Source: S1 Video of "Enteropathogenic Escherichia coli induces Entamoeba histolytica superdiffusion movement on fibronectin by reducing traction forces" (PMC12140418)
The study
The authors place trophozoites (the invasive form) of the parasite Entamoeba histolytica, strain HM-1:IMSS, on arrays of flexible PDMS micropillars and film them live. They ask whether prior contact with Escherichia coli affects how the parasites move and how hard they pull on the substrate.

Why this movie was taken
It is the control without bacteria. Untreated wild-type trophozoites are on pillars coated with human fibronectin, in serum-free medium at 37 °C. The imaging is bright-field with a 20x objective, with no fluorescent marker; the regular pattern in the background is the pillar array. Pillars are 2 µm in diameter, 5.3 µm high and 4 µm apart centre to centre. It is a single panel, one frame every 4 s, with the clock (minutes:seconds) running from 00:00 to 13:16. There is no scale bar; the paper gives the imaged field as about 266 x 266 µm and the mean cell diameter as about 25 µm.

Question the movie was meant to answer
How do trophozoites that have not met bacteria move and change shape on a fibronectin-coated pillar surface?

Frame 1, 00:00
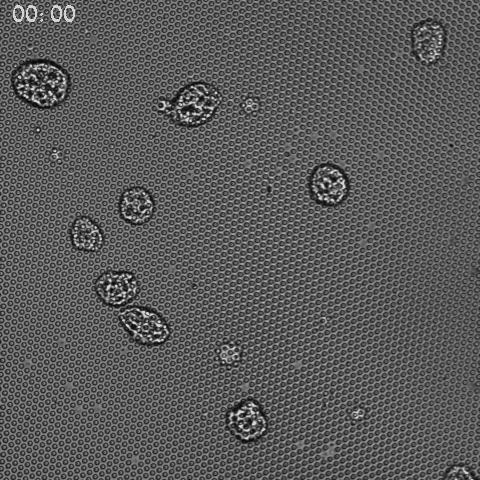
Entamoeba histolytica trophozoites crawl as single amoeboid cells, and here about ten of them sit on fibronectin-coated pillars, the state from which any movement will start. From other work, actomyosin at the rear raises internal pressure, blebs and pseudopods fill at the front, and the rear, or uroid, contracts and lets go. On fibronectin-coated glass the parasite grips about twice as hard as on bare glass, moves more slowly, and can switch to a broad Arp2/3-dependent front driven less by pressure (PMC11302856). It probably binds fibronectin through a β1-integrin-like receptor, although that receptor is still debated (PMC11302856), so it can pull on the flexible pillars. This control asks how trophozoites do this without meeting bacteria.

Most cells are now compact, round to oval and about 18 to 31 µm across, with no broad clear pseudopod, so few are strongly polarised. Their granular interior probably reflects the many vacuoles of this phagocytic cell, although pillars beneath add to the texture. One cell in the upper part of the field has a narrow knobbed extension, either a uroid or a small protrusion, and two lower cells lie almost in contact, one of them elongated. Small bright patches spanning a few pillars may be cell fragments or trapped material. One frame cannot show who is moving, or in which direction.

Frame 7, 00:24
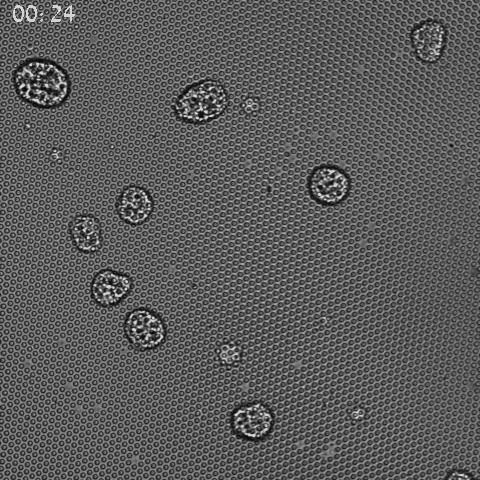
The trophozoites are remodelling their shape faster than they are travelling, and one of them now shows a clear front-rear axis. In the upper cell, the knobbed extension is drawn into the body mostly within the first 8 to 12 s, while the opposite edge advances about 4 µm. This supports the uroid reading over a new protrusion: the rear probably contracts and releases its adhesions, pushing cytoplasm forward, without a distinct clear bleb at the front.

The two lower neighbours separate. The elongated cell steadily withdraws its tapered end and rounds up, while the other shifts about 3 to 4 µm away and pulls in its facing side. Loss of adhesion at that tip and cortical tension could explain the rounding; active repulsion cannot be inferred. The bottom cell also smooths its knobbly outline and shifts about 3 µm.

Most others barely move, yet their granules rearrange, so their cytoplasm is active without net crawling.

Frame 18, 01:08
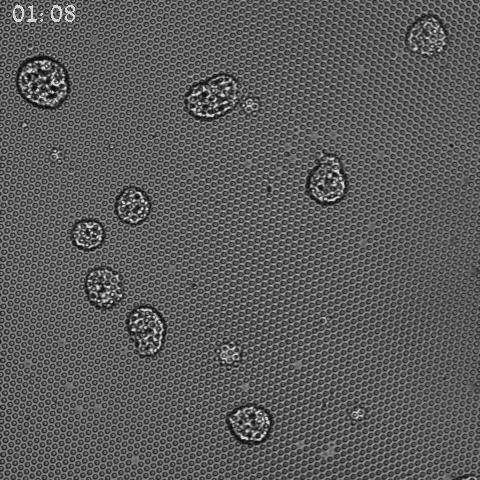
The trophozoites are now pushing out rounded lobes, and the right-central cell shows how abruptly this can begin. It is round at 00:48, but by 00:52 it has a narrow-necked lobe about 6 µm long that already looks granular. Over the next 16 s the lobe's base broadens into the body, which hardly moves. Growth of this size within 4 s favours pressure-driven expansion, with cytoplasm following at once. No empty bleb stage is seen, though one could have passed between frames, and fast actin-driven extension is not excluded because membrane and cortex are not labelled.

The upper cell keeps going away from its former knobbed end, supporting that end as its rear. It bulges forward, briefly narrows at the waist and advances about 6 to 7 µm, reaching a bright patch; whether it adheres there is unclear. At roughly 10 µm per minute since 00:00, it is truly crawling.

In the lower pair, one cell extends a lobe and becomes indented on one side without much net travel, so protrusion alone is not migration; forward traction and rear release are probably also needed. Its neighbour withdraws its tip and shifts about 4 µm the opposite way, continuing its earlier direction.

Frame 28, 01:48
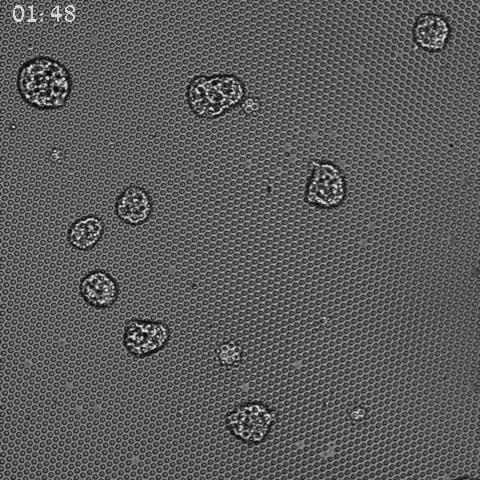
Most trophozoites are still making protrusions that seldom last, so they change direction more than they migrate. In the lower pair, the indented cell smooths out by 01:16. At about 01:24 to 01:28 it has a rim poor in granules on a new flank, and granules fill that side by 01:36. Its long axis turns by more than 45°, but its body shifts only about 3 to 4 µm. A clear rim that fills afterwards fits a bleb, although thin actin-rich ectoplasm would look similar. Its neighbour is the exception: it bulges toward it, then withdraws the bulge and rounds up, yet ends about 3 µm further in the direction it has kept since 00:00, about 10 µm in all. Slow, steady travel can therefore go on beneath the shape changes.

The right-central cell draws its lobe back into a small pointed tip while its body shifts slightly the other way. The lobe therefore did not become a front, probably because it gained too little adhesion to pull against.

The upper cell extends over the bright patch, then backs off about 4 µm by 01:48. The patch remains in place, so there is no sign that it was engulfed. In the upper-right corner, a cell draws in its tapered end and moves 3 to 4 µm the opposite way, consistent with rear contraction.

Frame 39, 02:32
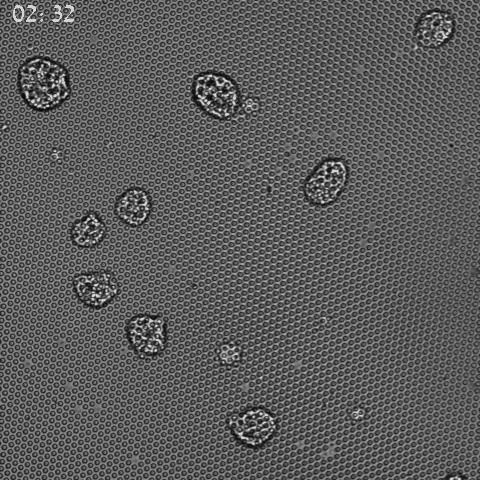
The trophozoites mostly turn in place, replacing one short-lived protrusion with another while the body stays put. The upper cell shows the sequence: by 01:56 it has withdrawn its lobe from beside the bright patch, then it bulges on an adjacent flank until about 02:16 and settles into an oval. Its long axis has swung by roughly 45°, but its centre has barely moved. The patch stays behind, again arguing against uptake.

The right-central cell absorbs its pointed tip by about 02:04, then pushes out a corner on its other upper flank that merges into an oval, with about 2 µm of net shift. In the lower pair, one cell's lobe shrinks to a knob and vanishes by 02:04, before a new bulge forms and is also lost. Its neighbour spreads one edge about 4 µm while the opposite edge holds, so it lengthens rather than travels.

Retraction before re-protrusion would fit contractility and pressure being redirected to new weak spots in the cortex, though unlabelled cells cannot show this. The bottom cell shifts about 2 to 3 µm away from its small knob, probably its uroid.

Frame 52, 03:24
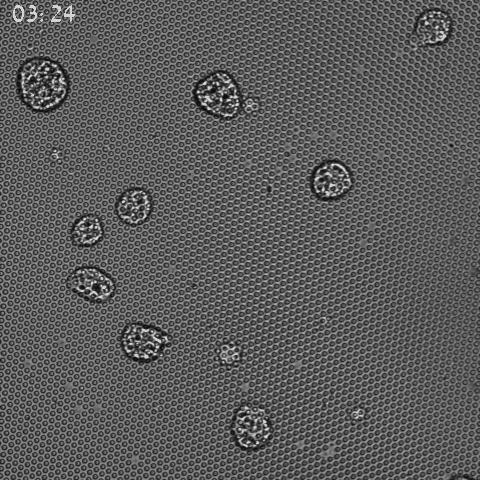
The trophozoites are mostly pulling protrusions back in and rounding up, so contraction acts more to reset their shape than to drive crawling. The right-central cell lengthens until about 02:48, then draws itself in and is nearly round by 03:16, about 22 µm across and only about 3 µm from where it began. The small left-hand cell also loses its pointed tip and rounds.

The upper-right cell shows what can hold a body back. It stretches into a broad taper by 03:08, then rounds by 03:24 while a thin strand still reaches the taper's far end. That strand probably marks lingering adhesion, though adhesions are unlabelled.

In the lower pair, one cell absorbs a small knob from its lower edge by about 02:56, forms another on a different side by 03:24, and shifts about 4 µm away from it, so its rear probably repositions. The other, now the elongated left-hand cell, does the opposite of rounding: its leading end creeps on about 3 µm while its rear gives up only about 1 µm, stretching it to about 27 µm along its old heading. It is about 14 µm from its starting point, so this front seems to hold.

The bottom cell absorbs its knob without advancing and turns its long axis upright, which weakens my earlier uroid reading.

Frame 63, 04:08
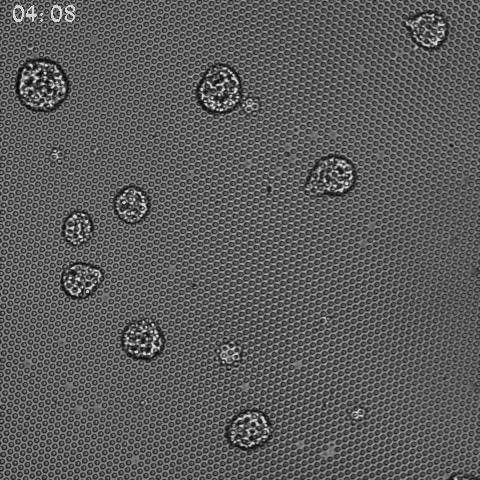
Two left-hand trophozoites now turn a shape change into a real step, whereas most others still reset in place. The small cell stretches sideways by 03:40, keeps a tapered trailing side at 03:52, then pulls it in and ends as an upright oval about 5 µm away. This extend-then-retract order fits a front that gripped the pillars before the rear contracted and released. The elongated cell just below moves about 6 µm the same way, its trailing side retracting more than its leading side advances, so it also shortens.

Rear retraction alone does not produce travel: the cell beyond them draws its knob into a thin, shifting tail, absorbs it by about 04:00 and rounds with almost no displacement.

The right-central cell, round until about 03:44, grows a granular taper while its opposite edge advances about 3 µm; the taper also reaches new ground, so it could be a protrusion or a rear. The upper-right cell forms a fresh point beside its shortened strand, so its polarity remains unsettled.

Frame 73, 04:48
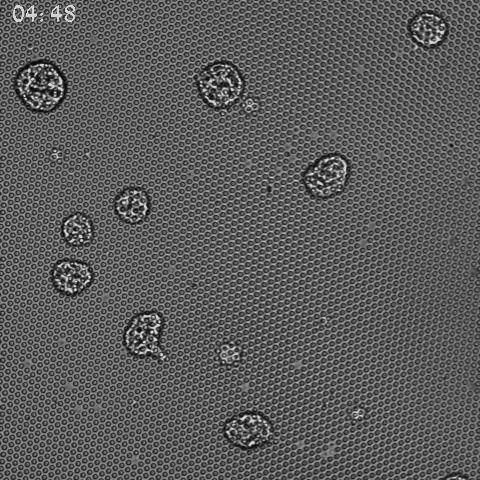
Two trophozoites now show how shape change becomes travel, while a third builds a thin tail without moving far. The elongated left-hand cell keeps its previous direction: it pulls in its trailing corner by 04:16, then its leading edge creeps on and the body ends about 5 µm further along. Rear release before frontal advance fits contraction pushing cytoplasm forward. The small cell above it stalls, so its step was not sustained.

The right-central cell broadens its taper as granules fill it and withdraws its opposite edge about 3 to 4 µm. The taper therefore acted as a weak front, resolving my earlier uncertainty.

The cell beyond the left-hand group stretches by 04:28, flattens one flank, then extends a thin tail from about 04:36 that deepens the hollow beside it. Cortical tension between two attached corners could hollow the flank. The tail reaches a few micrometres beyond the cell's old outline, so it is not simply a strand left behind by a retreating rear.

The upper-right cell absorbs its point and rounds in place.

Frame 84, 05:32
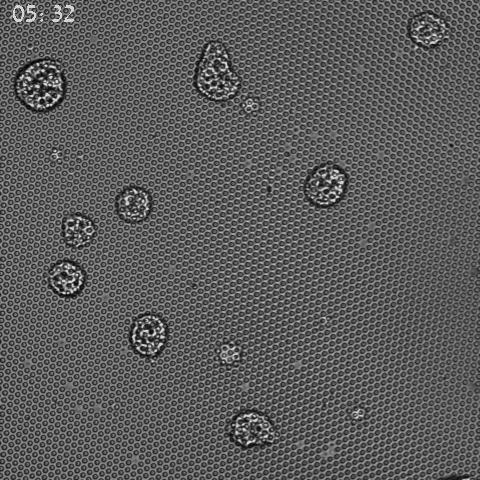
The trophozoites now put more of their shape changes into displacement, and two cells show it clearly. The right-central cell pushes a rounded bulge from its lower flank by 05:04. At 05:12 its opposite end is a narrow lobe, which it absorbs by 05:24, leaving a round body about 5 µm further along. Bulge first and rear withdrawal second fits a front that gripped the pillars before contraction emptied the back.

The upper cell, which had rested beside the bright patch, broadens and draws its near edge back about 3 µm by 05:16. A low bump then appears on the flank facing away from the patch, and between 05:24 and 05:28 it surges about 7 µm in 4 s, 10 to 11 µm in all by 05:32. The near edge moves less than 1 µm during this, so the cell stretches from a held rear rather than stepping. The lobe is granular as soon as it appears, so cytoplasm flows in with it; that speed favours pressure-driven expansion, though actin growth could contribute.

The tailed cell absorbs its tail by 05:12 and shifts about 2 µm toward the hollow flank as it rounds, so the tail did not mark the rear of a migrating cell.

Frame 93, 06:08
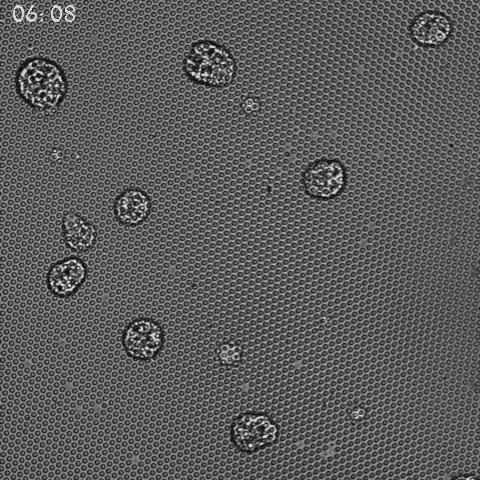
Some trophozoites convert shape change into short displacement, but their direction still does not persist. The upper cell completes its step when the rear gives way: between 05:36 and 05:40 the edge near the patch jumps back about 5 µm, while the lobe's far edge stays where it was. It then pushes a narrower lobe from a different flank by 05:56 and merges it into an oval by 06:08, its body about 7 µm further from the patch. The first lobe probably held enough grip for the rear to release, before pressure found a new outlet.

The right-central cell gives back part of its last step: its lower edge withdraws about 4 µm and its upper edge advances about 2 µm, so that front was not stabilised. The cell between the left-hand group and the bottom cell rounds and shifts about 3 to 4 µm sideways, mostly after 05:52, keeping much the same distance from the left-hand cells.

The small left-hand cell lengthens by creeping about 2 µm away from a granule-poor tip that stays put. The tip could be a lingering rear attachment or a bleb not yet filled. The cell just below bulges toward it, then settles into a tilted oval without travelling.

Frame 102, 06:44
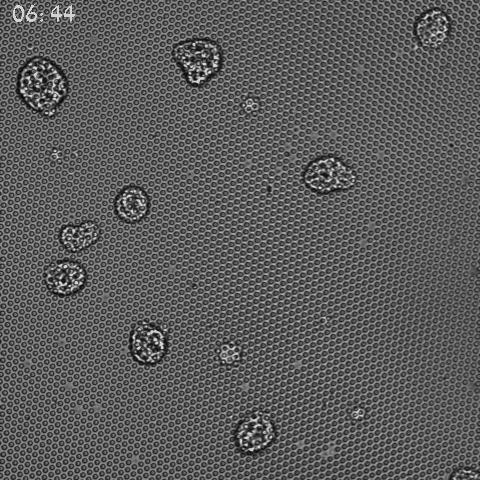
The trophozoites keep renewing their protrusions at new sites, and the upper cell shows contraction preceding expansion. By 06:40 it has drawn into a compact body, its outline nearly a tenth smaller than 8 s before and its patch-facing edge about 3 µm further back than at 06:08. Within the next 4 s it throws out a broad lobe about 8 µm long on the far flank, already granular, while the patch-facing edge withdraws another 4 µm. The whole body thus jumps 4 to 5 µm, so front and rear moved together. That burst favours pressure-driven expansion over actin growth alone.

The upper-left cell gives clearer bleb-like evidence: a granule-poor cap appears on its lower edge by 06:16 and is granular by 06:24, though its body hardly moves.

The small left-hand cell withdraws its granule-poor tip by 06:20 without filling it, which favours my lingering-attachment reading, then extends a granular lobe on another flank. The right-central cell extends about 6 µm while its opposite edge holds, so it stretches without travelling.

The cell between the left-hand group and the bottom cell grows a side knob, absorbs it by 06:44 and moves about 4 µm away from the left-hand cells. This cancels the sideways part of its last shift and takes it nearer the bottom cell, a turn rather than a simple return.

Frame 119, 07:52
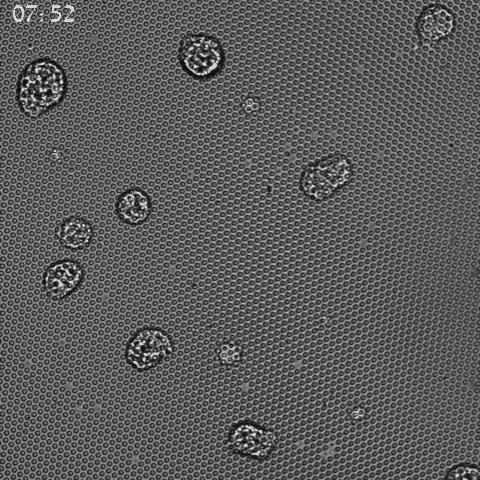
The trophozoites mostly cancel their latest protrusions and start new ones elsewhere, so shape change still yields little travel. The upper cell absorbs its lobe by 07:08 and is nearly round, about 23 µm across, to the end. It does not slide back, though: it stays about 4 µm beyond its 06:40 position, so the lobe probably gripped long enough for one short step before the cortex contracted.

The elongated left-hand cell, paused since about 05:30, gives one of the clearest bleb-like signs so far: a rounded granule-poor cap swells on its trailing flank from about 07:00 and is gone by 07:32, with granules reaching the edge. A bleb at the rear would not drive the cell onward, and its body barely moves.

The right-central cell reverses its polarity. Its pointed end shrinks, then from about 07:20 the opposite side tapers out and broadens into a granular lobe, yet its centre shifts only 2 to 3 µm. The small left-hand cell also absorbs its lobe, shifts about 3 µm the other way, and forms a small knob on that side. The upper-left cell loses its lower knob by 07:08 and bulges at a different lower corner by 07:40, without travelling.

The bottom cell makes the clearest new step. Between 07:08 and 07:20 its upper edge retracts and its long axis swings round, leaving it about 4 µm further along, which fits local release of adhesion.

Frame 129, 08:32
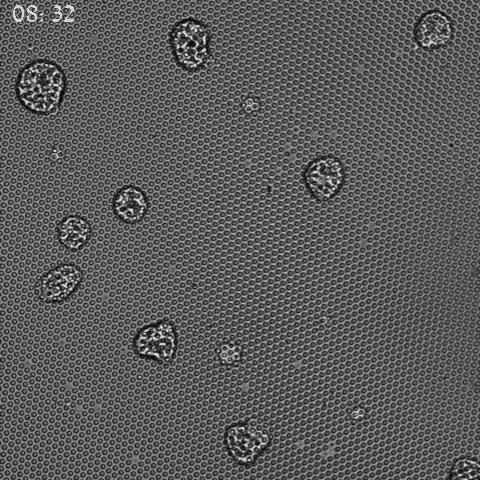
The upper trophozoite now completes a full crawling step, moving its body about 9 µm away from the bright patch. A small round knob forms on its patch-facing side within 4 s, by 07:56. Between 08:04 and 08:12 its opposite edge surges about 8 µm while the knob end holds, stretching the cell into a waisted strand of lobes. Granular cytoplasm then gathers at the front, and the trailing lobe shrinks to a faint tail that is nearly absorbed by 08:32. The knob, perhaps a bleb at first, thus became the rear, probably anchored until contraction emptied it and adhesion failed. Success here may reflect a front that gripped while the rear let go.

The cell between the left-hand group and the bottom cell moves about 6 µm toward the right-central cell, becoming angular with a lobe ahead. The bottom cell pushes out a broad lower lobe from about 08:12, leaving a knob on one side, but shifts only about 3 µm. The elongated left-hand cell shifts about 4 µm as it lengthens again, ending its pause.

Elsewhere contraction still mainly resets shape: the right-central cell withdraws its lobe in place, and the upper-left and small left-hand cells round up.

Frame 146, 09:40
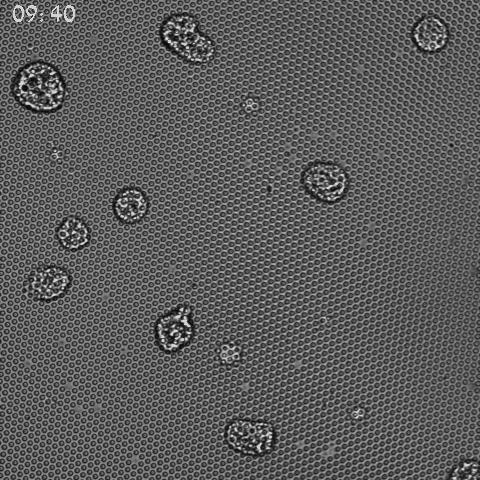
The cell between the left-hand group and the bottom cell now keeps its direction, crawling about 12 µm further toward the right-central cell. It loses its angular outline, becoming an upright oval by 08:56, then creeps on until 09:40, with no single burst. This suggests repeated grip and rear release. By 09:40 its leading end has narrowed to a knobbed neck beside a rounded body, so that front may be failing or turning into a rear.

The elongated left-hand cell moves about 6 µm roughly the other way. Its trailing edge withdraws mainly by 09:04, then its leading edge creeps forward with a thin, granule-poor margin visible by 09:40. Contraction pushing cytoplasm ahead would fit the order; a slow thin front would also fit the actin-driven protrusion described on fibronectin (PMC11302856).

The upper cell does not sustain its step. It extends sideways by 09:16, then a pointed corner swells into a broad lobe between 09:28 and 09:40, leaving two lobes joined at a waist. The upper-left cell absorbs a lower lobe in place, while the right-central and bottom cells turn their long axes with little travel. The two smallest left-hand cells stay round, so activity differs widely between cells.

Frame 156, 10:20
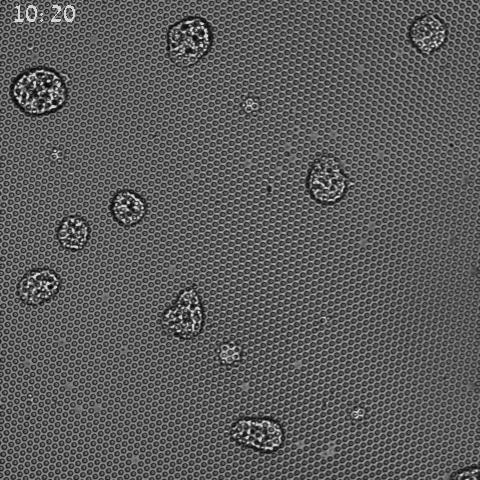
Three trophozoites now turn shape change into sustained steps, and one corrects my doubt about the knobbed neck: it was becoming a front. In the cell between the left-hand group and the bottom cell, the neck persists to 09:48, then granular cytoplasm broadens it into the body by 09:52. The end beyond it creeps on while the rear follows, shifting the body about 11 µm in the neck's direction. This fits a narrow but gripping protrusion, widened by pressure-driven flow. A new side lobe from 10:12 may divert the next step.

The elongated left-hand cell keeps its heading for another 6 µm, both ends moving together, so front advance and rear release are probably coupled. The bottom cell moves about 4 µm toward its broad end, drawing its rear into a taper.

Contraction still only resets the upper cell, which fills its waist and rounds in place. The right-central cell bears a small side knob from about 09:52 and later bulges upward with little travel, and the two smallest left-hand cells stay round.

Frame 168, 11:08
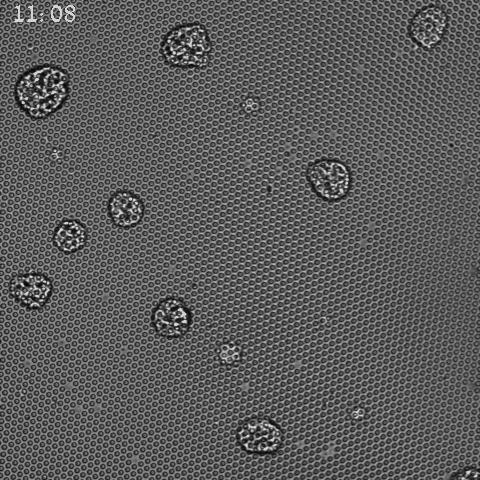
The trophozoite between the left-hand group and the bottom cell turns its side lobe into a new front, confirming that the lobe would divert its next step. The lobe merges into the body by 10:36 while the narrow end shortens. By 10:44 a granular knob juts from the opposite flank, and after 10:52 it is absorbed, leaving a round body about 8 µm along in the lobe's direction. The knob could be a residual rear attachment pulled in by contraction, or a brief protrusion that failed.

The elongated left-hand cell keeps its heading for another 5 µm. Its rear withdraws first as it rounds by 10:44, then a granular lobe grows at the front, fitting contraction that drives cytoplasm forward.

The upper-right cell lengthens and shifts about 5 µm, leaving behind a bright speck that has lain on the pillars since the cell first drew back from it before 01:48. The speck is residue, not a trailing attachment. Elsewhere shape mostly resets: the upper cell stretches obliquely, then shortens; the bottom cell absorbs its taper without frontal advance; and the right-central cell loses its knob in place.

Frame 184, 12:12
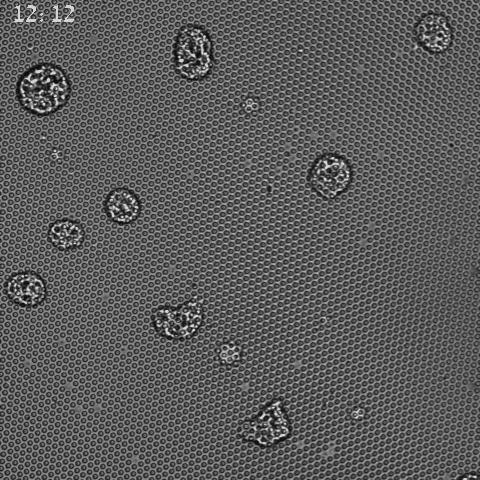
Two trophozoites now rebuild a polarised shape, but only the bottom cell turns it into clear travel. It points upward by 11:20, swings through blunt, angular outlines, then between 12:00 and 12:12 thrusts out a granular apex. A knobbed taper lingers behind, and the body ends about 7 µm along, fitting frontal grip with a rear still being emptied.

The cell between the left-hand group and the bottom cell goes from round to extending a narrow knob by 11:20. The knob's tip barely moves afterwards while granules fill its base and the body spreads into a half-moon. By 12:12 the flank between its corners is hollow, probably because the cortex contracts between adhesion sites.

The upper cell contracts by 11:28, then extends a new lobe and withdraws its old side, becoming upright about 5 µm away.

The upper-right cell rounds as it shifts back about 5 µm toward the speck, undoing its last step. The elongated left-hand cell slows to 3 to 4 µm.

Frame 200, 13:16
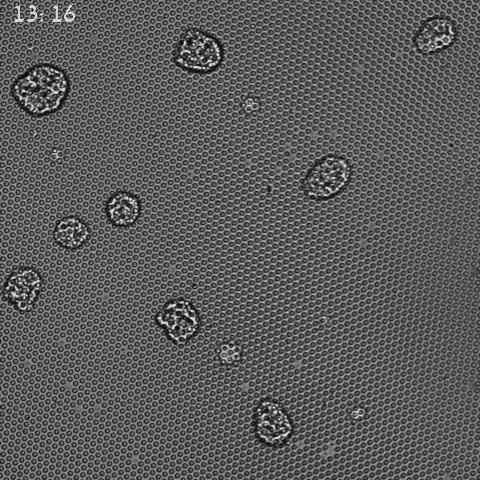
At the close of the movie, the trophozoites again spend their contractility on reshaping more than on travel. The upper cell becomes angular, then thins upright by 12:32. By 12:44 it has pulled up its lower end and shifted several micrometres away from it, but it then broadens sideways and settles back, turned about 90° and only about 3 µm from where it began. The step probably failed because no front held.

The bottom cell empties its trailing taper by about 12:44 as it becomes oval, confirming that taper as a rear; its apex does not advance further, so release completes the step without starting another. The half-moon cell fills its hollow as its corners retract, consistent with loosened adhesions, then forms a knob on a new flank. The elongated left-hand cell keeps changing outline and ends with a small lower knob, its run stalled.

Across this control, near-continuous remodelling yields short, intermittent steps, with persistent runs in only a few cells.

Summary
Each trophozoite couples three processes: protrusion, grip on the fibronectin-coated pillars, and contraction with release of the rear. Protrusion ran almost continuously, but travel occurred only when a front held while the rear let go. From the start the cells differed. The upper cell crawled about 15 µm in its first 84 s, and the elongated left-hand cell, one of the lower pair at 00:00, drifted about 19 µm in the first four minutes, while most others reshaped in place: a rapid lobe at 00:52 was later withdrawn, and contraction often restored a round outline. More cells made steps after about 04:08. The upper cell threw out fast lobes at 05:24–05:28 (about 7 µm in 4 s), 06:40–06:44 and 08:04–08:12, and each was accompanied or followed by a shift of the body. The cell between the left-hand group and the bottom cell crawled between about 08:00 and 10:20, then changed direction. The elongated left-hand cell ran furthest net, about 50 µm, with a pause between about 05:30 and 08:00, then slowed and stalled. The bottom cell protruded at 12:12 and emptied its rear by 12:44. Lobe speed and occasional granule-poor caps fit pressure-driven blebbing, known from other work in this parasite. Slow fronts may instead use the actin-driven mode with weak pressure gradients described on fibronectin (PMC11302856). Cortex, membrane and adhesions were unlabelled.

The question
Trophozoites that have not met bacteria reshape continuously but move intermittently, extending broad lobes, withdrawing knobs and tapers, and turning often. Comparing 00:00 with 13:16, net displacement ranges from roughly 3 to 5 µm (upper-left, right-central and upper-right cells), through about 8 µm (the two smallest left-hand cells) and 15 to 20 µm (bottom cell and the cell above it), to about 30 µm (upper cell) and 50 µm (elongated left-hand cell, about 4 µm/min net). The frames at 08:00–08:32 and 09:40–10:20 show productive steps; 02:32 and 07:52 show reshaping with little travel. The movie answers the descriptive question clearly for these cells, but only partly for the population, since about ten cells are shown. It cannot show the effect of bacteria, and pillar forces were not measured here.

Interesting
1. Cells under the same conditions differ greatly in persistence. The elongated left-hand cell turned about three quarters of its path into net displacement, the upper cell only about a quarter of a longer path, while the large upper-left cell stayed in place. This could reflect stable polarity or adhesion state. The difference is clear, the cause unknown. Longer tracking with labelled actin and myosin II, plus pillar deflection, would test it.

2. The upper cell's outline shrank by nearly a tenth before its burst at 06:40–06:44, and the lobe was already granular one frame later. Its bursts at 05:24 and 08:04 had no such shrinkage, so visible compaction is not required. Contraction may still load pressure that a weak cortex then releases, without changing the outline. I am sure of the sequence in one case and unsure of the mechanism. Faster imaging of membrane and cortex, with myosin inhibition, would test it.

3. Narrow knobs had different fates: one widened into a front (09:40–09:52), another became a rear (07:56–08:32), and others were absorbed. Local adhesion may decide which. I am fairly sure of the fates, but the role of adhesion is a guess. Simultaneous traction and adhesion imaging, on fibronectin-coated versus uncoated pillars, would test it.

